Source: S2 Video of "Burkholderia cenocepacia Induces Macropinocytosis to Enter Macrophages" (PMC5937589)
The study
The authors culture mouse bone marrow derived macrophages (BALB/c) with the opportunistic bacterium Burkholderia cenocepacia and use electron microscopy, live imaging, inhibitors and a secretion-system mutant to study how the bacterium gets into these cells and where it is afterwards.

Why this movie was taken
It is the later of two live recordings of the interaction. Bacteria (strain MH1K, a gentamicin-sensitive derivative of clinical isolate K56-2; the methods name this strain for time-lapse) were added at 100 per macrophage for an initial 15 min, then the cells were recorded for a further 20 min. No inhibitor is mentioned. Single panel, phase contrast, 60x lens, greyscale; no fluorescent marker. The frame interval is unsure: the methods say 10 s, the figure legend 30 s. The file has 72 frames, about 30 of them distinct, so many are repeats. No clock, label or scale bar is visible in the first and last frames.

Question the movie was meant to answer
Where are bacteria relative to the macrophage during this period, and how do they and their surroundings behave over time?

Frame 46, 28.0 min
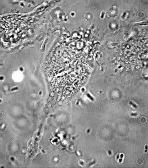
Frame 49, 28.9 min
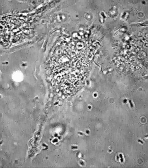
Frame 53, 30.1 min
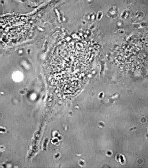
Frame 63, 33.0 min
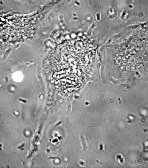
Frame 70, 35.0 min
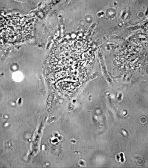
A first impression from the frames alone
The vacuole and its rod lose contrast at the end while neighbouring vesicles stay sharp. Seen: at 32.7 min the lumen is very bright inside a thick dark rim, and at 33.0-33.3 an oblique rod is visible. At 33.8, 34.4 and 35.0 only a grey ring remains, with no distinct rod. The bright vesicles at the nearby upper margin stay crisp, so loss of focus across the whole field explains this poorly, contrary to the lean of my note. Inference: the vacuole may have moved in height relative to the vesicles, or its lumen may have come closer to cytoplasm in refractive index. The rod could also have lost density or left the compartment. A rodless-looking grey ring at 29.8 that shows a rod again at 30.1 favours reversible height or tilt changes, but the final loss spans three different images. It matters because it could be the only sign of a change of state in this vacuole.

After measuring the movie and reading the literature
Germ-holding bubble fades in macrophage, cause untested
In the last three pictures of a live recording, one fluid bubble holding a bacterium inside a macrophage looks fainter and its bacterium can no longer be picked out with confidence, but the fading continues a slow decline and a shift in height or overlap could explain it as well as a real change in the bubble.

The cause of this fade cannot be settled here: no focal stack, bacterial marker or membrane marker exists, and the claim rests on one vacuole in three images.

A living macrophage holds one bacterium in a round fluid vacuole near its nucleus. The first reader saw the vacuole end as a grey ring without a distinct rod while vesicles nearby stayed crisp.

The pixels support part of this. The file holds 30 distinct images, and the grey ring occupies the last three. Ring contrast there is 83, 87 and 74, against 107-132 at the start. Nearby vesicles and debris stuck to the dish keep their contrast, so the whole field did not lose focus. The ring itself is still there, above all random cytoplasm sites in 3 of 3 images.

The ring does not fade suddenly. It weakens through the recording, and the last images lie on or slightly below that trend. The rim radius also falls, from 4.7 to 4.3 pixels. The rod score drops to the level of cytoplasmic texture in all three images, a run lower than any earlier one (p=0.039 for any such run, tested after the fact). A dark streak remains in two of them, but a second measure of the dark core is also at its lowest, so whether the bacterium is still visible is undecided.

One earlier image argues for reversibility: at frame 51 ring, radius and rod all dip, and all recover in the next image. In the other movie, one vacuole fades as it enters the granular zone near the nucleus; from frame 243 it cannot be told from granules. That fits overlap, but adds only one case.

I infer (about 0.65) a change in height, tilt or overlap, possibly with mild shrinkage. Against this, ring and rod do not vary together after detrending, surrounding texture does not blur, and the rod is low for three images running. A lumen that concentrates as it shrinks is a fair rival (0.25), since macropinosomes of this cell type do so (PMC9203271). Loss, lysis or escape of the bacterium has no positive evidence beyond poor visibility.

The paper describes free movement only. Its Figure 5 ends at movie frame 44 by eye, so the final stretch is not shown. What is left as new is small: one bacterium-holding macropinosome becoming hard to see. A focal stack with fluorescent bacteria and dextran would decide.

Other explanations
1) Lumen concentration with shrinkage (maturation), about 0.25. For: radius falls with time (rho -0.80); macropinosomes of this cell type shrink and concentrate solute (PMC9203271). Against: lumen brightness hardly changes; the frame 51 dip reversed. Needs a dextran or quantitative-phase test, not possible here.
2) Bacterium lost density, was lysed or left, or membrane broke, about 0.05. For: rod and core-dip scores at background in 3 of 3 last images. Against: ring persists in 3 of 3; streak in 2 of 3. No membrane or bacterial marker.
3) Local pixel or compression artefact, about 0.05. For: vacuole only about 9 px wide. Against: three different images agree; duplicates near identical. Whole-field defocus is excluded by vesicles and debris.

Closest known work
Nearest: PMC9203271 (opened): bone marrow macrophage macropinosomes shrink to about 20% of volume and concentrate dextran 5-15 min after M-CSF. Same cell type and direction; differs in no bacteria, fluorescence, and far stronger shrinkage than about 23% here. Left as new: only that one bacterium-holding macropinosome becomes hard to see in phase contrast, cause unknown.
PMC5937589 (source, opened): same movie, free movement only.
PMC3405007 (opened, passages): MH1K in LAMP-1-associated vacuoles at 4 h; no live phase imaging.
PMC7971856 (opened, passages): B. cenocepacia escapes to the cytosol; strain J2315, hours.
PMC5432432 (opened, passages): tight versus spacious M. tuberculosis phagosomes.
PMC7485983, PMC4868309 (not opened): Shigella vacuole rupture beside macropinosomes.

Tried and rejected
Whole-field focus loss: rejected by vesicles and debris. Abrupt ring loss: rejected, trend continues. Joint ring/rod fade: no detrended correlation. First S1 tracker locked onto bright granules; dark-core version used, but its late values fall within the granule background. Local blurring: not supported. Searches for a phase-contrast fade of bacterial macropinosomes: no direct match. The sensor dirt ring was measured but does not report focus, so it is not used.

